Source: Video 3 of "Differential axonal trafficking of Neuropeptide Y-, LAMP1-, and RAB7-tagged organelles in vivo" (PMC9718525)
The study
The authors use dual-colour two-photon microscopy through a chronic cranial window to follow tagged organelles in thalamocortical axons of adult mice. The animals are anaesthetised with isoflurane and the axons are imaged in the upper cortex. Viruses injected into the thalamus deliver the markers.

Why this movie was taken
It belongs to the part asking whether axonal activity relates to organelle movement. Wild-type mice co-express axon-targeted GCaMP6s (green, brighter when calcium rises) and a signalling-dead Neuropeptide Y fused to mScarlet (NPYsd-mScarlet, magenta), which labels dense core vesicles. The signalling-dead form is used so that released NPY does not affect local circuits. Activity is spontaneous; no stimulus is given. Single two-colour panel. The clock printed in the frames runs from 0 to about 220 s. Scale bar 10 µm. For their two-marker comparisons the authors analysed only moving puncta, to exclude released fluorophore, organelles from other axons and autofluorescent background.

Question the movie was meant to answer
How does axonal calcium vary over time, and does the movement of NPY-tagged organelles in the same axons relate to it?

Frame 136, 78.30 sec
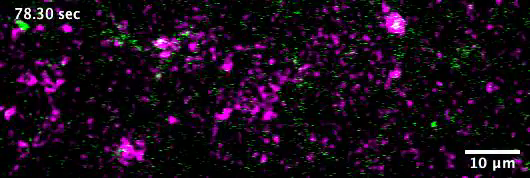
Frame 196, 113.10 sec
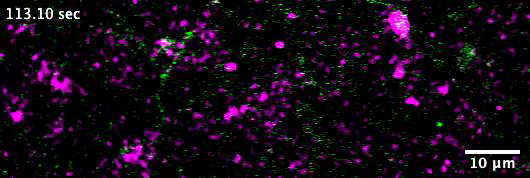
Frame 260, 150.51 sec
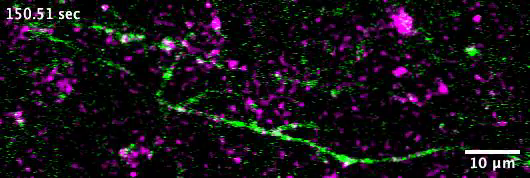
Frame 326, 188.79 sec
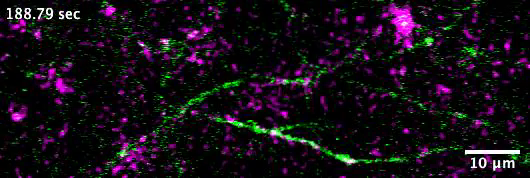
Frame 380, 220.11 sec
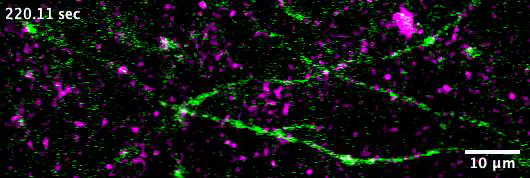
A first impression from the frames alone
Neighbouring axons switch one after another to a high-GCaMP6s state that does not recover. Seen: for about two minutes these axons are nearly invisible. The branched axon then lights up over about 120-142 s, the arch over 161-172 s and a crossing axon from about 165 s. All are still visible at 220 s, apart from a joint dimming near 190-197 s. Known: GCaMP6s normally decays within seconds of a short burst. Inference: this is less like isolated spikes than a change of state, such as prolonged tonic firing as anaesthesia lightens, failing calcium extrusion, light-driven calcium loading, or a local ionic disturbance passing between axons. The recruitment seems far too slow across this field for classical spreading depolarization. Depth drift could contribute.

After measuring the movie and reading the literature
Neighbouring axons begin long calcium bouts in turn
In one movie of a lightly anaesthetised mouse brain, an axon that was very probably in view but dark for two minutes became bright with calcium, a neighbouring arch and a crossing axon followed about 25-45 s later, and all were still bright at the end, apart from short dips that show the signal can still fall within seconds.

What is missing comes first. This movie has no calcium-independent fill, z-stack, EEG or spike block, the other movies cannot test it, and it is one field. Cause and neuron identity are therefore untested.

For two minutes a branched axon shows almost no GCaMP6s signal. Four of its five segments begin to flicker at about 123 s, and all five pass half-maximum by 138 s. A neighbouring arch follows at 163-170 s and a crossing axon at 169 s. All three named structures are still bright in the last ten seconds.

Focus is the obvious danger. The field slides 2.3 um sideways, the magenta pattern changes slowly, and breathing-like jumps show another plane; a top-right axon appears in jump frames long before it is otherwise seen. The paper corrected only x-y movement.

The branched axon passes two tests. While it was dark, one NPY organelle travelled along its bends, most clearly at 57-79 s, and a blind search found the strongest track on the axon rather than at eight lateral offsets. Frames paired one-to-one on the magenta channel show it brighter after onset in 6 of 6 normal and 5 of 5 jump pairs. The arch and crossing axon pass only the second test: 7 of 7 normal pairs in four of five segments, 6 of 7 in the fifth, and 4-5 of 5 jump pairs. No organelle was found on them beforehand. Matching is incomplete: few late frames found partners, and reference structures F and V3 show depth was not perfectly equal. I hold the calcium rise as very likely for the branched axon and only likely for the other two.

'Does not recover' is wrong as worded. The branched axon falls near baseline at 159 s and returns within about three seconds; at 193-195 s all three structures dip and come back. Magenta depth indices are unchanged in both dips and F does not dim, but V1 and V3 do, so a focus slip or a common input remains possible. The quick returns argue against failed extrusion, light loading or a spreading ionic event. Prolonged uneven firing is the simplest cause, but it is inferred.

The paper already reports bouts, with about 10% of time active and a maximum near 32%. This clip sits near that top, with a longer bout than the plotted example. Staggered starts and joint dips were not found in its figures on activity. The nearest outside paper opened concerns cortical cell bodies in burst suppression. This is a modest new case of known bouting.

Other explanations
1. Depth drift brings axons into focus (about 0.12 for A, 0.3 for B and D). For: drift and excursions are measured; matches are incomplete and not perfect in depth; no moving punctum on B or D before onset. Against: punctum on dark A; matched pairs 6/6, 5/5, 7/7; flat red index during the arch's onset. It does shape fluctuations and the apparent late start of A's upper-left part.
2. Failing calcium extrusion or light-driven loading (about 0.07). For: long plateau; no laser-power test. Against: A falls near baseline and returns within about 3 s; V1 under the same scan does not switch.
3. Local ionic disturbance or spreading depolarization (about 0.03). For: staggered starts. Against: V1, next to the recruited axons, does not rise; fast dips and returns. Extracellular ions were not measured.
4. Anaesthetic lightening as the cause of the bouts (untested; about 0.3, compatible with the best explanation). For: three structures switch in the same direction. Against: no EEG or physiology; breathing-like excursions continue.
5. Display scaling, splice or bleed-through as source of the green rise (about 0.02). Against: steady green background 6.9 v 7.6. Red on A rises about 0.29 of green with r = 0.76, as bleed-through would, though a true in-focus red component cannot be separated from it.
6. The dips are focus slips, not calcium (about 0.3). For: V1 and V3 dim too. Against: red indices unchanged, F not dimmed.

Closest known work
Nearest, opened: PMC9718525 (the source; passages and figures). Same: spontaneous bouts in the same kind of axon. In this clip A is above half of plateau in 0.32-0.37 of normal frames, B and D mostly 0.19-0.24, against a paper maximum near 0.32 over longer recordings; the two measures are not identical. Left as new: staggered starts in adjoining axons and a bout of over 80 s with brief shared dips.
PMC13333928 (opened, passages): asynchronous, changing recruitment of cortical neurons in isoflurane burst suppression. Same: individual recruitment under isoflurane; differs: cell bodies, burst suppression.
PMC4830828 (opened, passages): sparse desynchronised cortical activity at 0.5% isoflurane, synchrony at 1.5-2%. Differs: layer 2/3 cell bodies, no minute-long bouts in passages read.
PMC5974322 (opened, one Methods passage): imaging of thalamocortical boutons; nothing on long bouts found there.
Abstract only, not opened: PMC7835516 (local asynchrony in burst suppression), PMC9518861 (two-channel motion control), PMC10998915 (GCaMP6s-induced seizures in dentate gyrus; a lead on indicator effects, untested here).

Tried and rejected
Pure focus drift was my first reading (block averages show old structures fading, new ones appearing); rejected as sole cause for A, not fully for B and D. My first matching mixed excursion and normal frames and reused frames (F 66 before v 31 after), so I replaced it with one-to-one matching within frame type. Red brightening along A as proof of focus: rejected, scales like bleed-through. Moving puncta on B and D before onset: none above lateral controls. Dips confined to recruited axons: rejected, V1 and V3 dim too. Absolute dF/F not computed: frames are background-subtracted and contrast-scaled.

